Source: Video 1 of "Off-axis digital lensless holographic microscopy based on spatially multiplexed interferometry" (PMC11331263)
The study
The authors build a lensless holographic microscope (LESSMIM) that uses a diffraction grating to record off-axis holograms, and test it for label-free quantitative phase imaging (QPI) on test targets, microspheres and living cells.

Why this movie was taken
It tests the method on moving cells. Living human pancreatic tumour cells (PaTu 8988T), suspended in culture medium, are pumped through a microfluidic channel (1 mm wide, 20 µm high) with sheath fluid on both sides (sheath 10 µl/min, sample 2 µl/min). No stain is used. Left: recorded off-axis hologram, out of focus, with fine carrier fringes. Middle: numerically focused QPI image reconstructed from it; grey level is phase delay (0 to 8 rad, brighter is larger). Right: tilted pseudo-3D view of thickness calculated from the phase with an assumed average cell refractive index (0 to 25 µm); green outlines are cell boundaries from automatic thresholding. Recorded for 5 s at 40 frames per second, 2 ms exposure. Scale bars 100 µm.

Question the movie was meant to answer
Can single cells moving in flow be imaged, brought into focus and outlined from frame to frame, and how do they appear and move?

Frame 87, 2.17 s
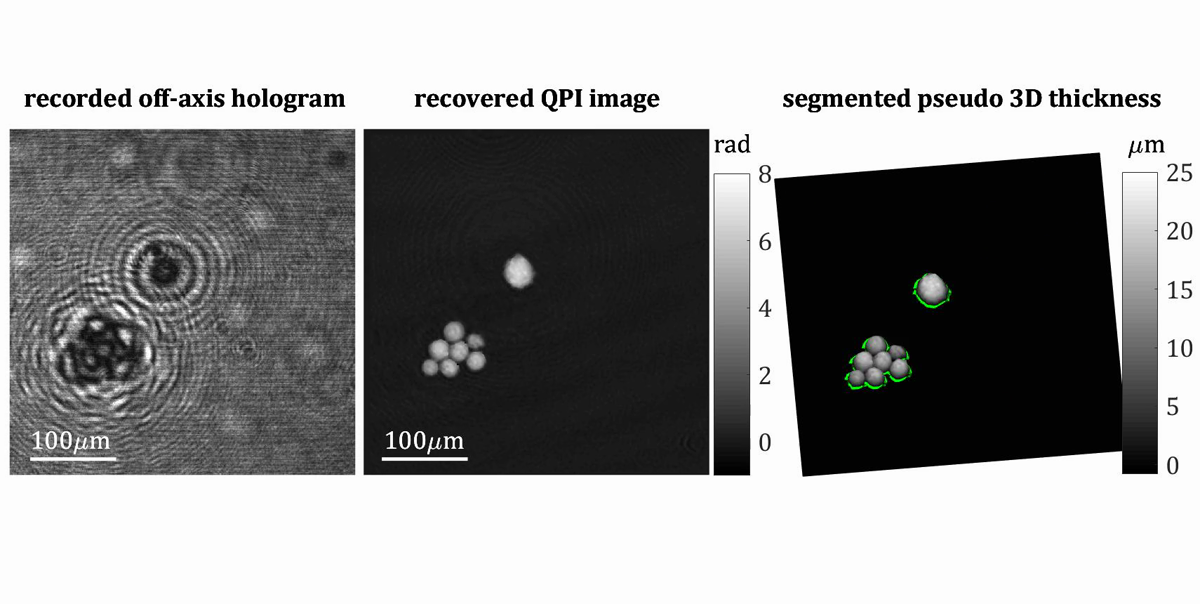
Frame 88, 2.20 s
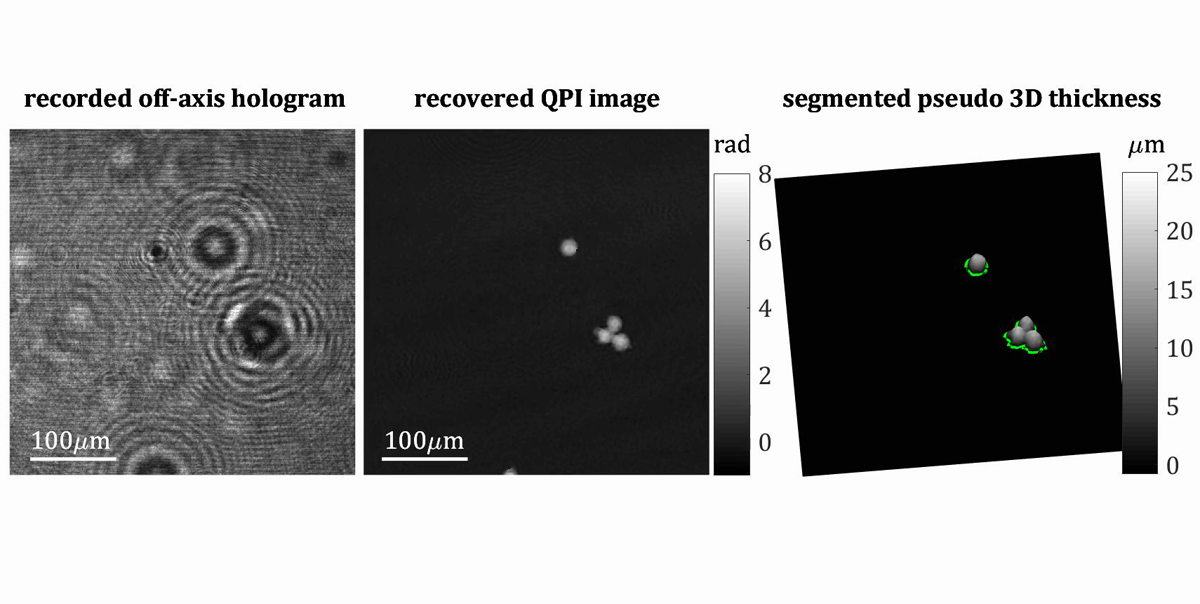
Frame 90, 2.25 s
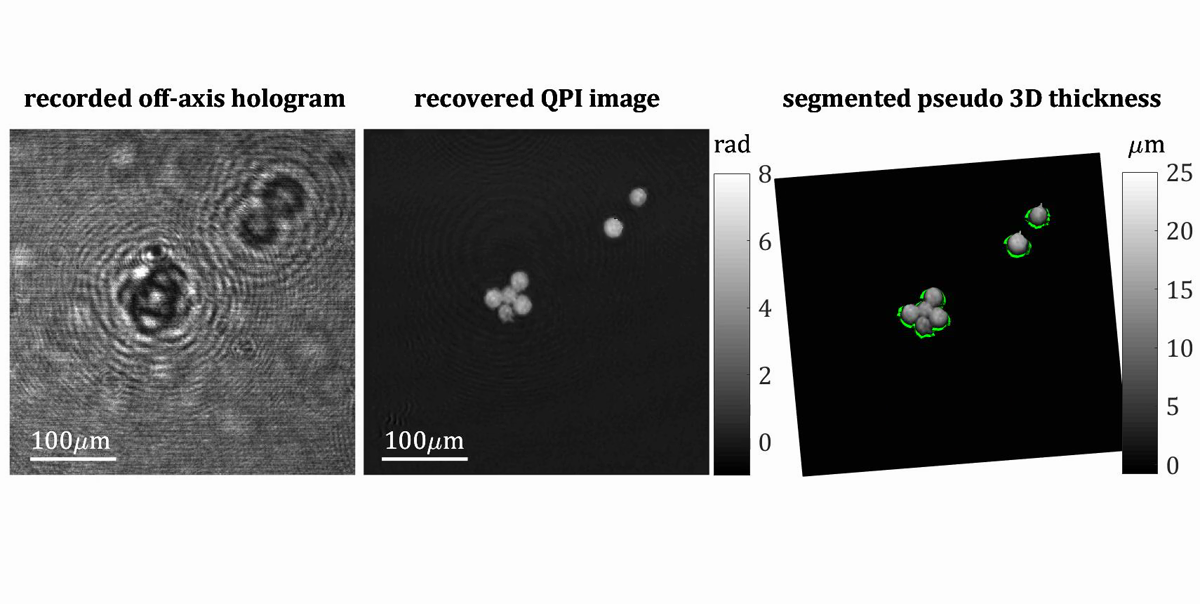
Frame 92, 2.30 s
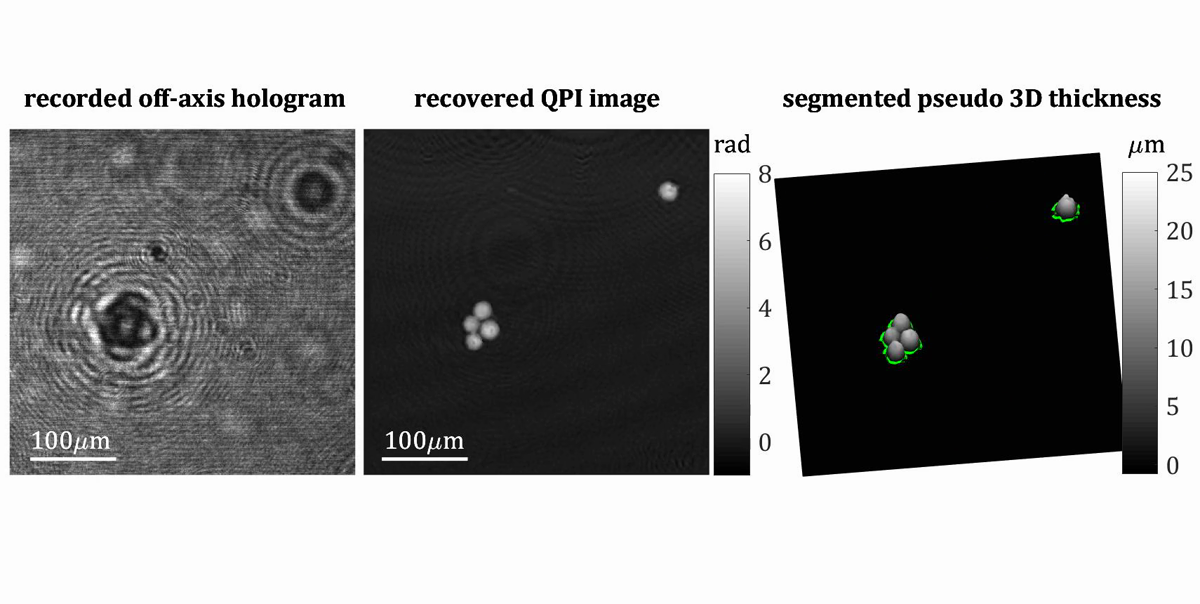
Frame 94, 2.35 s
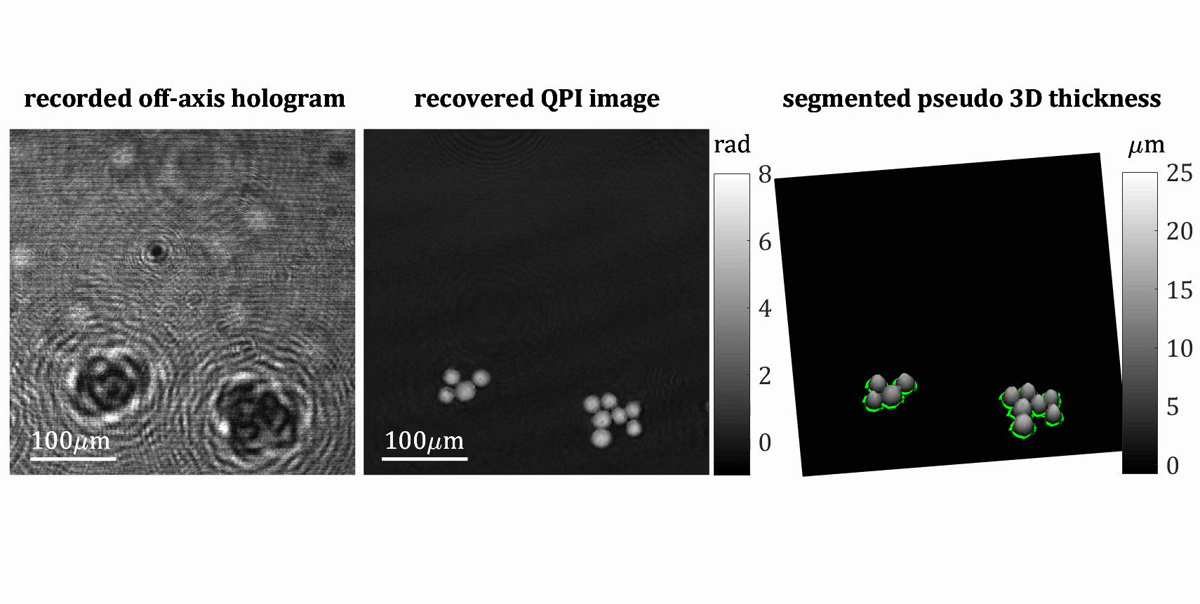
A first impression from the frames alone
Giant bodies with about three to four times the dry mass of a typical cell recur in the suspension. Frames: three bodies of roughly 30-40 µm pass among cells of about 20 µm, with total phase noted at about three to four times that of a typical cell. The two later ones are smooth and undivided; the first has a textured plateau. Established: total phase scales with dry mass, and polyploid giant cells are known in other tumour lines. Inference: these may be rare polyploid or multinucleate cells, passing a 20 µm-high channel without lodging. Fused cells, cell-in-cell structures or tightly compacted aggregates could look similar. The background mentions no such subpopulation.

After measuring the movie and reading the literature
Three outsized bodies among flowing tumour cells
Three of 189 isolated round objects in this film of flowing pancreatic tumour cells are undivided bodies with about three to four times the usual optical mass, probably single giant cells, and they lie outside the paper's plotted cell statistics; no stain shows what is inside them.

What is inside these bodies cannot be tested here: there is no DNA or membrane stain, and no second movie. What can be tested is whether they are real and whether they look like clumps.

Most objects are alike: round, about 18 µm across at half-maximum, total phase varying by about a quarter. Three of 189 isolated round objects differ (1.6%, interval 0.3-4.6%). In frames 149, 87 and 163 they hold 4.3, 4.1 and 2.9 times the median total phase and are 26-32 µm wide at half-maximum. Total phase follows dry mass (established). They are not optical accidents: no clipping, edges as steep as in ordinary cells, and raw hologram rings outside the ordinary range.

Are they clumps? The movie holds many. Above 2.6 cell masses, every other object has solidity 0.90 or less, the three 0.95-0.97. Solidity alone is not enough: model clusters built from real cells reach it when packed tightly. But those models then peak at 9.7-17 rad instead of 7.1-7.7 and are far less even inside. The models use rigid cells; soft cells pressed together remain possible, most of all for frame 87 with its pointed, bumpy outline. Masses near whole numbers also leave that door open. The three lie near the extended size-mass line of ordinary cells. A single giant cell is the likeliest reading, about 75% for frames 149 and 163 and 60% for frame 87.

Polyploid or multinucleate is a further step, and only inferred. No mass steps are seen, and values of 2.3 and 1.9 suggest a possible continuous tail. Flattening by the channel is not shown, since larger ordinary cells also have lower index.

The paper shows the bodies, unlabelled, in Fig. 6e. Fig. 7 ends near 11.6 µm radius and 860 pg; these three have 14-17 µm and about 1.2-1.8 ng scaled to the paper's mean. My unscaled mean mass is 18% above theirs, unexplained, but my mean radius agrees. The paper discards clusters and says nothing about these.

Nearest known: spontaneous giant cells in other tumour lines, 2-5% of MDA-MB-231. What remains new is small: phase masses of three such bodies in PaTu 8988T in flow. The practical point is that the published histogram lacks its extreme upper tail in this recording. Membrane and DNA staining of the same suspension would decide.

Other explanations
1. Compacted aggregate whose cells have deformed against each other (about 20% overall; about 30% for frame 87). For: aggregates are common; 4.3, 4.1 and 2.9 are near whole numbers; frame 87 has an irregular outline. Against: no resolved aggregate above 2.6 masses exceeds solidity 0.90; rigid-cell models fail on peak phase, core uniformity and fine contrast. Deformable, tightly joined cells were not modelled and remain possible.
2. Cell-in-cell or recent fusion (5-10%, not separable). For: would give one smooth body. Against: no inner outline is seen, but resolution is too low to exclude it.
3. Upper tail of one continuous size distribution rather than a distinct class (40-50%; compatible with single giant cells). For: ordinary size-mass line; values 1.6-2.3 fill part of the gap. Against: two bodies stand apart near 4.2, but two objects do not make a peak.
4. Optical artefact: defocus, dust, unwrapping, display scaling or motion blur (under 3%). Against: raw ring patterns differ from ordinary cells and edge steepness is normal; no clipping; four ordinary cells near the dust mark have 0.76-1.24 masses; mean widths of isolated objects along and across the flow are equal (15.8 and 15.9 px).

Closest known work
Nearest: PMC5923373 (opened, passages): spontaneously arising giant cells with raised genomic content in established solid-tumour lines, enriched in MDA-MB-231; cites multinucleate pancreatic cancer cells in mouse metastasis models. Same: outsized cells without drug. Differs: nuclei or DNA imaged; not PaTu 8988T; no phase, no flow.
PMC6085392 (opened, passages): cells with excess DNA are 2-5% of MDA-MB-231. Same: rare large subpopulation. Differs: adherent, DAPI-defined, breast line.
PMC7355023 (opened, passages): buoyant mass of L1210 cells as drug-induced polyploidy rises to 128N, DNA-to-size ratio comparable. Same: single-cell mass in a flow device. Differs: induced, leukaemia, resonator.
PMC13257396 (opened, passages): review, including pancreatic tumours; pathology.
PMC6348604 (opened, keyword search): PaTu 8988t apoptosis; no match for giant, polyploid or multinucle.
PMC11331263 (opened): source; bodies visible in Fig. 6e, outside Fig. 7.
Left as new: only label-free phase masses of three such bodies in PaTu 8988T in flow. Ten searches gave no direct match; that is not proof of absence.

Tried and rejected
Scale-bar error: low-threshold outlines (21.5 µm) exceeded the paper's mean diameter (17.3 µm); Otsu contours restored agreement, so it was a threshold effect.
Solidity as sole proof of a single body: rejected, because tightly packed model clusters reach the same solidity.
Flattening as proof of squeezing: not distinguishable from lower index in larger cells.
Mass steps at 2, 4 and 8: not seen.
Giants hidden in clumps or at edges: a largest-inscribed-circle search over 558 objects put the same three first (16.3, 15.8, 13.3 µm), next 11.7. At a lower threshold, some four-, five- and seven-cell clumps also reach 15-18 µm, so the circle test separates only at the higher threshold.
The 'total peaks' count of 1,034 in a check includes edge and label artefacts and was not used.
Frame 183 (2.3 masses): raised background of 0.19 rad and 5 near-clipped pixels make its value insecure.
Withdrawn from the first version: 'about one in a hundred' cells, and edge sharpness stated without a measurement (now measured).

